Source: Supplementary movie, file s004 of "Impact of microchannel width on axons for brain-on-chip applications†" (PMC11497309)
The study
The authors grow primary neurons from embryonic day 18 rats (cortical or thalamic) in transparent PDMS microstructures on poly-D-lysine-coated glass, and test how the size of the available space affects axons and their growth cones.

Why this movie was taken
It is an overnight time lapse of a young culture, day 2 or 3 in vitro, made to follow axon movement and growth cone shape. Neurons were seeded as a low-density suspension. The design has a hexagonal seeding well (side about 145 µm) narrowing to an area about 50 µm wide and 2 µm high, which leads to a row of parallel tunnels 600 nm high and of differing submicron widths (up to 1 µm), followed by microchannels. Red is most likely mRuby3, delivered by AAV with a neuronal (synapsin) promoter; grey is brightfield. Confocal, single panel. The printed clock runs from 0 to 595 min over about 60 frames, roughly 10 min apart. Scale bar 100 µm.

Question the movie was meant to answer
How do labelled axons and their growth cones move and change shape over time in the well and around the tunnel area?

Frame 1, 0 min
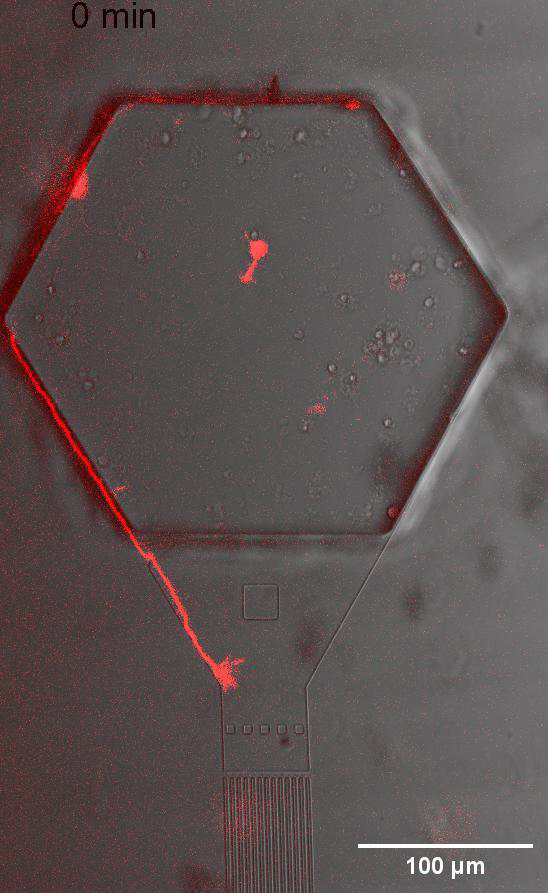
Young rat neurons are extending axons from a seeding well toward tunnels that will test how little space a growth cone can enter. An axon elongates at its growth cone: actin-driven filopodia and lamellipodia probe the surface, adhesion to poly-D-lysine gives traction, and microtubules advance behind to consolidate the shaft. The tunnels, 600 nm high and up to 1 µm wide, are far smaller than a spread growth cone, so entering one would require the cone to reshape. mRuby3, probably a cytosolic fill, outlines only the transduced neurons, so unlabelled neurites could go unseen.

One labelled axon has already grown about 220 µm along the well wall and the tapering edge, measured from the nearest well corner, consistent with axons' known tendency to follow edges. Its growth cone is splayed, with finger-like protrusions, at the corner where the funnel narrows, roughly 50 µm short of the tunnels, so it is probably exploring. A labelled soma sits against the wall farther back and may be its source, but signal along that wall hides any connection. In mid-well, a second neuron has a round soma and one clear short process with a widened tip, an earlier stage of outgrowth; a barely visible stub lies on its opposite side. The small round bodies nearby are unlabelled cells or debris. No labelled axon is clearly inside a tunnel yet; the haze there is diffuse.

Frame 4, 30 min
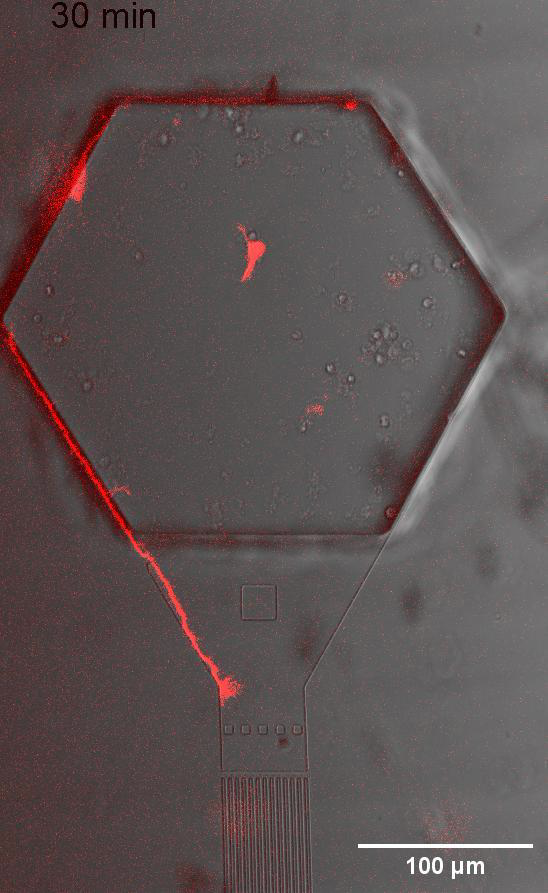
The leading axon is mostly probing at the corner rather than extending steadily: its growth cone gains only about 5 to 10 µm in 30 min. By 10 min the cone has split, one prong following the wall around the corner and the other reaching into the open funnel. By 20 min it is a single fan again, and at 30 min it is more compact and has just rounded the corner. This probably reflects competing actin protrusions, with adhesion and microtubules stabilizing the side that keeps the wall.

The shaft is active too. Fine side protrusions near the funnel entrance and just behind the cone appear at 10 min and are gone by 20 min, like exploratory filopodia. Another, farther back in the well, persists throughout and could be a young collateral or a neighbour's neurite.

The mid-well neuron now extends a thin second neurite opposite the first, out of the stub that was barely visible before, while the first one's widened tip has narrowed. Extending several neurites is usual before one becomes the axon. No labelled axon has reached the tunnels.

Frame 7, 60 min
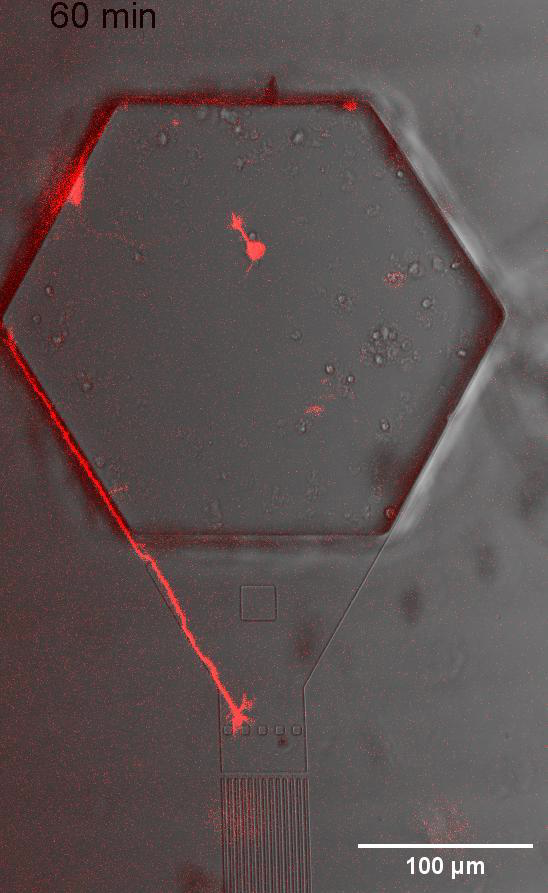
The leading axon switches from probing to steady advance and leaves the wall. Until 40 min its growth cone only spreads into a broad fan just past the corner. It then moves about 7 to 11 µm every 10 min and reaches the row of small square features, probably PDMS posts, with its tip about 25 µm short of the tunnels. At 50 min one lobe lies along the wall and another reaches into the open space; by 60 min the cone is narrower, forked and about 10 µm from the wall. Contrary to my earlier guess, the wall side was not the one stabilized. The axon continued almost in line with its shaft, perhaps because stiff microtubule bundles resist turning, as reported for axons at corners.

The mid-well neuron reverses its investment: its first neurite loses its tip swelling and thins to a faint thread without disappearing, while the opposite one lengthens and gains a growth cone. Emptying a neurite rather than withdrawing it leaves a track that could refill later. This fits neurite competition before polarization, when cytoplasm and actin-rich material are probably redistributed; neither is yet clearly an axon.

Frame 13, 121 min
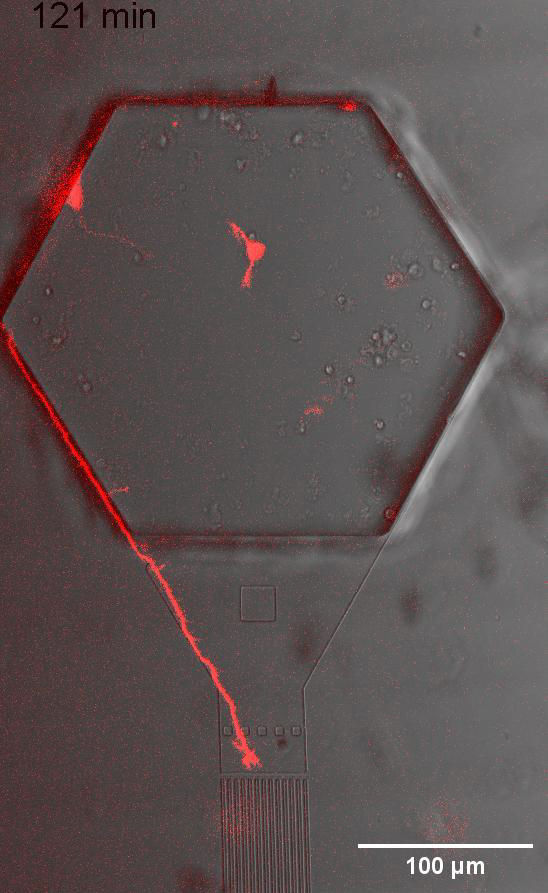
The leading axon passes the row of posts and stops just short of the tunnels, advancing in bursts. Its growth cone gains about 8 µm by 70 min, then stalls: it splays to nearly 20 µm wide at 80 min and shrinks to a small tip at 90 min. At that moment a frilled swelling appears on the shaft, roughly 35 µm back. By 101 min the swelling is gone, the cone is broad again, and the tip then advances about 4 µm every 10 min. This resembles the actin waves known in cultured neurons, growth-cone-like structures that travel down axons at 2 to 3 µm/min and enlarge the cone on arrival. Transient side filopodia could also explain it, since 10-min sampling cannot show travel.

The mid-well neuron swings its investment again: the soma bulges beside the thin neurite by 90 min, and that neurite has thickened and gained a growth cone by 111 min, while the opposite tip narrows. Such alternation suggests it remains unpolarized.

The leading cone, about 5 µm from the entrances, has not entered one.

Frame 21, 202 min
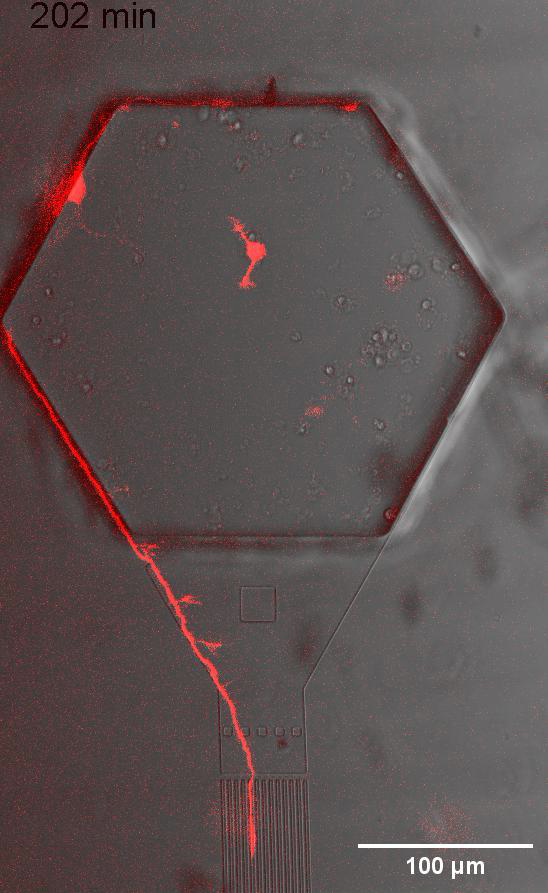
The leading axon tries one tunnel, abandons it and commits to the next, so tunnel choice is still reversible after entry. At 131 min its cone is splayed about 5 µm short of the entrances. By 141 min a faint, slender process lies roughly 15 to 20 µm inside one tunnel; by 151 min that tunnel is empty and a brighter process lies about 20 µm inside its neighbour, 4 µm away, leaving only a short spur outside. Either the first process withdrew and the cone re-entered, or a rival prong won; 10-min sampling cannot tell.

Lateral spread is lost inside. Presumably actin protrusion is now restricted to the tunnel's long axis, while microtubules and cytoplasm follow. The brighter, spindle-like distal stretch is probably the elongated cone, although blur hides its true width. Confinement does not slow growth overall: after a near-pause to 161 min, the tip reaches about 45 µm inside by 191 min, then pauses again.

Behind it, the shaft sprouts toward the open funnel. Frilled protrusions come and go at two sites; one extends about 18 µm with a forked, cone-like tip by 202 min. Recurrence in place suggests young collateral branches rather than travelling actin waves, though they may yet retract.

The mid-well neuron keeps two short neurites, still without a clear axon.

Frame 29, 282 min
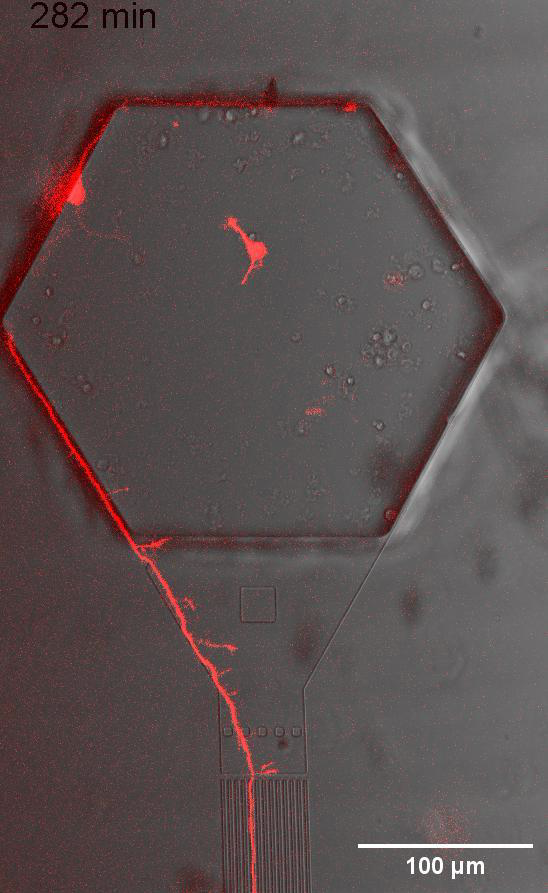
The leading axon keeps elongating in its tunnel while its unconfined shaft sprouts sideways. The pause ends: the tip gains about 8 to 10 µm by 212 min and passes out of view by 232 min, at least 65 µm inside, so its later behaviour is unknown.

Side protrusions arise only outside the tunnel, as expected if its walls block lateral actin growth. The lower funnel sprout thins, hovers near 20 µm and then lengthens to about 28 µm with a small cone-like tip by 282 min, strengthening the case for a young collateral; microtubule entry would probably decide whether it lasts. Its upper neighbour curls toward the tunnels, then shrinks, while another sprout lengthens where the well meets the funnel.

A frilled swelling also forms just before the entrance at 242 min and becomes a forked protrusion along the tunnel row. At 242 min only, a faint prong also dips several micrometres into the tunnel beside the occupied one and is gone 10 min later, so the shaft still tests neighbouring openings. The swelling may be new branching, or an actin wave diverted by the narrow opening.

The mid-well neuron still alternates: one neurite thickens, and by 282 min the other loses its broad tip.

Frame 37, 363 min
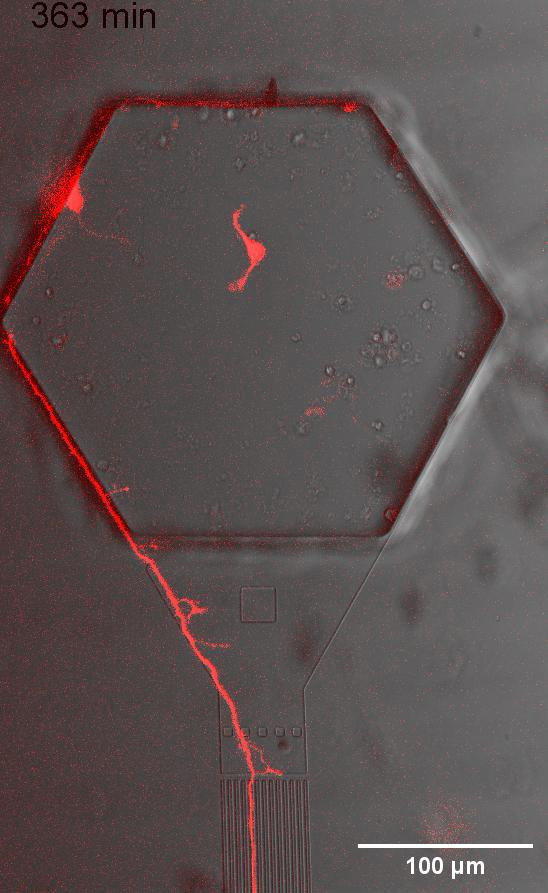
The mid-well neuron completes another swing between its two neurites. By 292 min a large swelling fills the upper neurite about 15 µm from the soma; by 313 min the swelling is at the tip, which reaches nearly 30 µm while the lower neurite thins. This order fits an actin wave carrying material outward, though a growth cone that contracted and then re-extended would look similar. The upper neurite curls into a hook by 333 min, then thins without retracting fully, as the lower one thickens and gains a broad cone. It still has no clear axon.

The axon's sprouts also trade places. By 303 min a fine branch arches from the shaft just below the posts and meets the sprout beside the entrance, forming a loop; this thin link is still present at 363 min, so the two may adhere to each other. The entrance sprout extends to about 23 µm along the tunnel row by 333 min, then shortens without entering another tunnel. The lower funnel sprout peaks near 323 min and thins, while its upper neighbour forms a curled, branching protrusion. None is clearly stabilized, so their future as collaterals remains open. The confined shaft remains unbranched.

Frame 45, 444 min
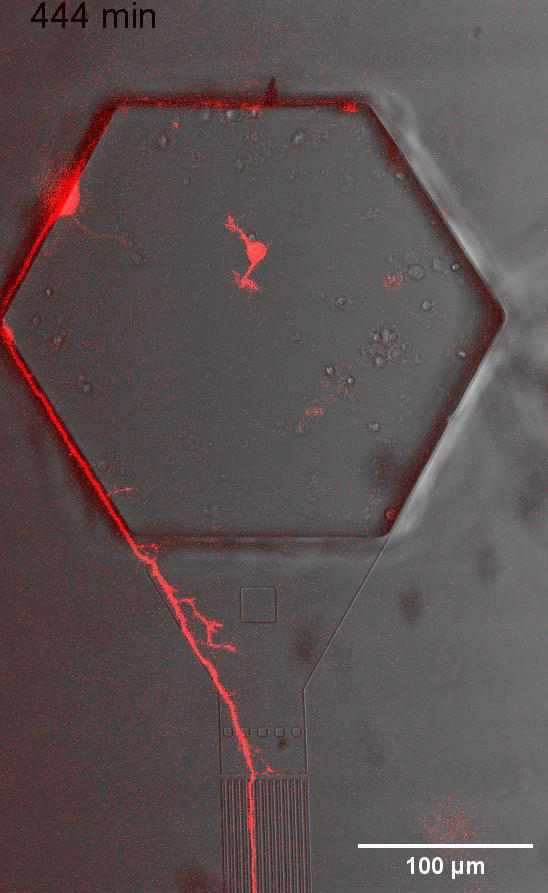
The leading axon now invests most visibly in its two funnel sprouts, and the lower one rebounds from its earlier thinning. By 393 min it has a broader tip; it grows to 31 to 35 µm with a cone-like, at times forked, tip by 404 to 434 min, then shortens to about 27 µm by 444 min. Such regrowth suggests a lasting core, perhaps with microtubules, although the late retreat argues against full stabilization. Its upper neighbour uncurls and extends toward the tunnels, branching until one branch meets the lower sprout at 444 min. Nearer the well, another sprout curves back to the shaft by 383 min and holds as a small loop. The sprout beside the entrance stays short and enters no second tunnel.

Along the well wall, a labelled thread becomes visible between the wall soma and the corner where the leading axon emerges. This strengthens the case that this soma is its source, although wall signal still blurs the join.

The mid-well neuron alternates less strictly. The lower neurite is frilled at 393 min and short and swollen near the soma at 404 min, while the upper one thickens; by 414 min both carry cones. By 444 min the lower cone is broader. Brief soma protrusions at 373 and 434 min may be failed starts of a third neurite. It still has no clear axon.

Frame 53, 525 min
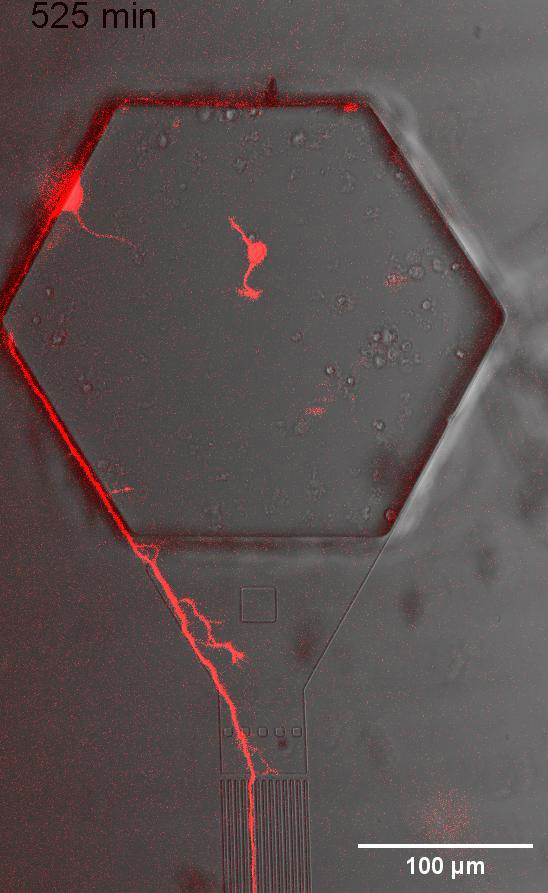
The axon's two funnel sprouts now share one growing tip, and the upper sprout probably supplies most of it. The upper sprout's swelling lies at their meeting point at 454 min; by 464 min a broad growth cone lies beyond it, on the lower sprout's distal stretch. From then on that stretch is brighter than before, while the lower sprout's own base is usually fainter than the upper sprout. The upper growth cone has therefore probably grown along the lower sprout, using it as a track, although the two overlap too closely to exclude regrowth of the lower one. The shared tip forks at 494 min and by 525 min lies about 36 µm from the lower sprout's base, up from 27 µm. This persistence strengthens the case for a collateral, probably with microtubules in its core, though that is not shown. The entrance sprout remains short and enters no tunnel.

The mid-well neuron's lower neurite contracts into a compact tip by 474 min, then lengthens by about 8 µm by 484 min and spreads a broad cone that lasts. The upper neurite briefly regains a hooked cone at 494 min, then thins. The lower one leads for now, but past reversals argue against calling it an axon.

The wall neuron's faint neurite, about 45 µm long, brightens without lengthening, perhaps by filling with cytoplasm, although a focus shift could contribute.

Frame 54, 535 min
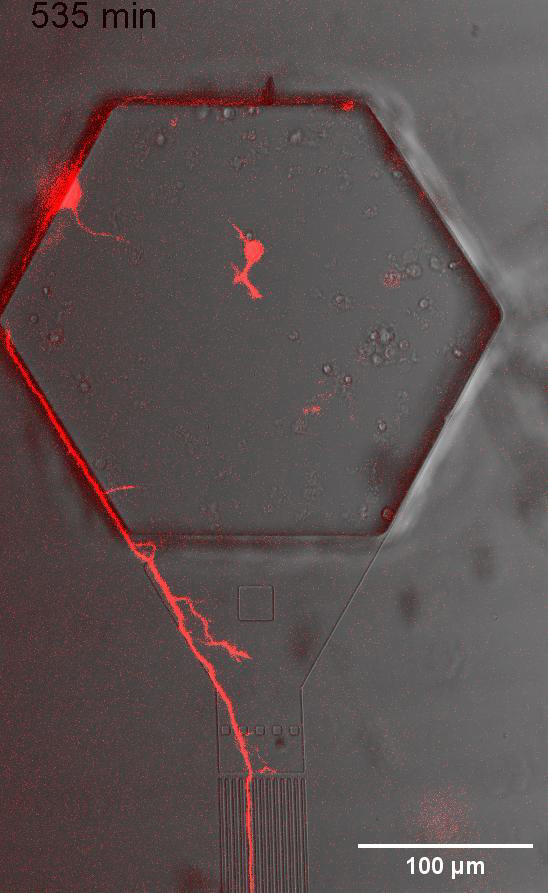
The mid-well neuron reorganizes its leading neurite rather than swinging back to the other one. The lower neurite's broad cone is gone: a frilled swelling with protrusions pointing back toward the soma now marks the bend, and a thicker arm about 15 µm long runs from it to a compact tip. The tip reaches only a few micrometres beyond the old cone's forward lobe, so this is mostly remodelling. Probably one lobe was consolidated as neurite while the other withdrew toward the bend, though an actin wave stopping there would look similar in one 10-min step. The upper neurite thins further and loses its broad tip, which fits competition for shared material. Neither is yet clearly an axon.

The axon's shared funnel tip gains about 5 µm, to about 40 µm from the lower sprout's base, with its cone still frilled, in line with a persisting collateral. The path through the upper sprout stays the stronger of the two links to the shaft. The entrance sprout enters no tunnel.

The wall neuron's neurite now ends in a small bright tip, possibly slightly shortened, but its faint distal end makes this uncertain.

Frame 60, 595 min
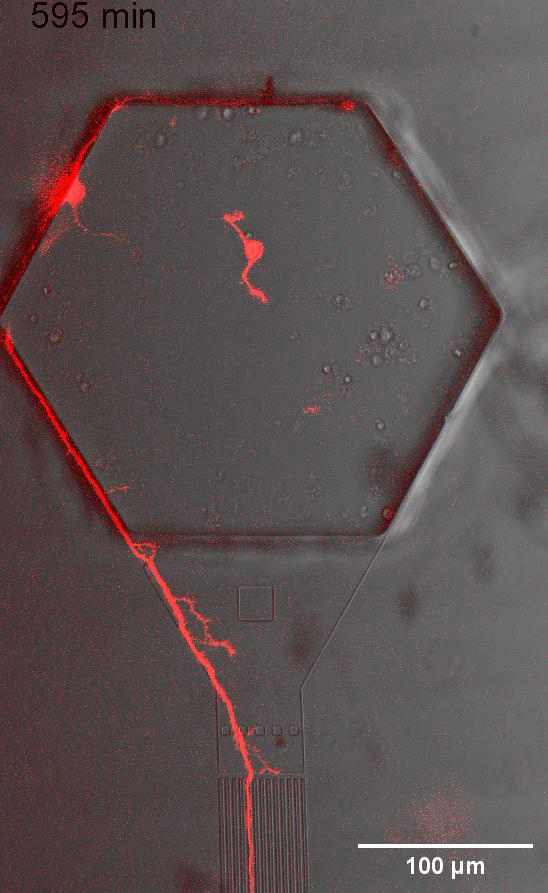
The mid-well neuron alternates again, ending with a growth cone on both neurites and still no clear axon. Its lower neurite first smooths into one arm, but by 565 min that arm has shrunk to a spike and the broad cone has swung to the other side of the bend. This corrects my last note: that lobe was not consolidated. The cone spreads both ways at 575 min, then turns back and re-extends by 595 min as a smoother neurite with a compact tip. Meanwhile the upper neurite regains a bulb at 575 min, thickens, and ends with a broad, hammer-shaped cone, probably as actin-rich material is redistributed.

The axon's shared funnel tip turns toward the tunnels and then fluctuates: from about 40 µm at 555 min it drops to about 31 µm at 565 min, re-extends to about 37 µm at 575 min and ends near 30 µm. It persists, but its future as a collateral is unsettled. The shaft also puts out a small protrusion beside the posts from 565 min and a brief one higher up at 585 min. The entrance sprout fluctuates, reaching about 19 µm at 565 and 585 min, and ends near 15 µm without entering a tunnel. The visible confined shaft remains unbranched, which still fits walls blocking lateral protrusion.

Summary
A young axon elongates as its growth cone's actin protrusions probe and pull, while microtubules presumably consolidate the shaft behind. One labelled axon followed the well wall, and its splayed cone paused at the funnel corner (0 to 40 min). It then left the wall, advanced in bursts, stalled near 80 to 90 min, and was about 5 µm from the tunnels at 121 min. At 141 min a thin process lay 15 to 20 µm inside one tunnel; by 151 min that tunnel was empty and the axon occupied its neighbour. By 232 min its tip had passed out of view, at least 65 µm in.

The shaft left outside then became more active. Sprouts had appeared by 131 to 141 min and from about 202 min grew larger in the funnel and later beside the entrance, repeatedly extending and retracting. The lower funnel sprout reached about 35 µm by 434 min. The upper one met it at 444 min, and from 464 min they shared one growing tip, probably supplied mainly through the upper sprout; it reached about 40 µm by 535 to 555 min and ended near 30 µm. The mid-well neuron alternated growth between two short neurites throughout, without a clear axon. mRuby3, probably a cytosolic fill, shows shape only; actin and microtubule roles are inferred.

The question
The movie answers the question partly. It clearly shows one growth cone changing from splayed and probing at the corner (0 to 40 min) and before the entrances (80 to 131 min) to slender inside a tunnel (141 to 191 min), with one change of tunnel on the way. Well and funnel growth is exploratory, with forking, spreading and stalls; the mid-well cones also form and collapse repeatedly (0 to 595 min). Tunnel growth is straight and unbranched. The confined tip advanced about 35 µm/h (151 to 222 min), against roughly 20 µm/h overall before entry (0 to 131 min) but about 45 µm/h in its open-space burst (40 to 80 min). Confinement therefore did not clearly speed or slow it.

It cannot compare tunnel widths, because only one labelled axon enters and its tunnels' widths are unreadable. Blur hides the confined cone's true shape, the tip is lost after about 232 min, and 10-min sampling misses filopodial dynamics.

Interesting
1. Entry was reversible: the axon reached 15 to 20 µm into one tunnel, left it within 10 min and used the next, 4 µm away. In the study's two other recordings, one axon also entered and withdrew before committing, and another briefly probed two tunnels and hovered near the entrance for hours. Growth cones may test several openings with thin actin-rich processes until microtubules follow into one. Confidence is high for the switch and low for the mechanism, or for any preference by width. Imaging many entries every 30 s with actin and microtubule reporters, in tunnels of known width, would test it.

2. Larger sprouts appeared mainly around and after entry, pointed into open space, and were never seen on the confined shaft. The walls may block branching, or the constriction may divert material backward. The spatial difference is fairly secure, though faint filopodia could be missed; the cause is uncertain, and shaft age could explain the timing. Comparing same-age axons outside tunnels, with actin and microtubule reporters, would separate these.

3. The mid-well neuron often enlarged one neurite as the other thinned to a thread, but by 414 and 595 min both carried cones. This suggests imperfect competition before polarization. In cultured hippocampal neurons, actin waves widen neurites and bring bursts of kinesin transport and outgrowth before an axon forms [PMC4805541], which could produce such swings. Confidence is moderate for the alternation and low for its mechanism. Imaging LifeAct and an axonal kinesin-1 motor-domain reporter every minute, followed by axon marker staining, would test it.

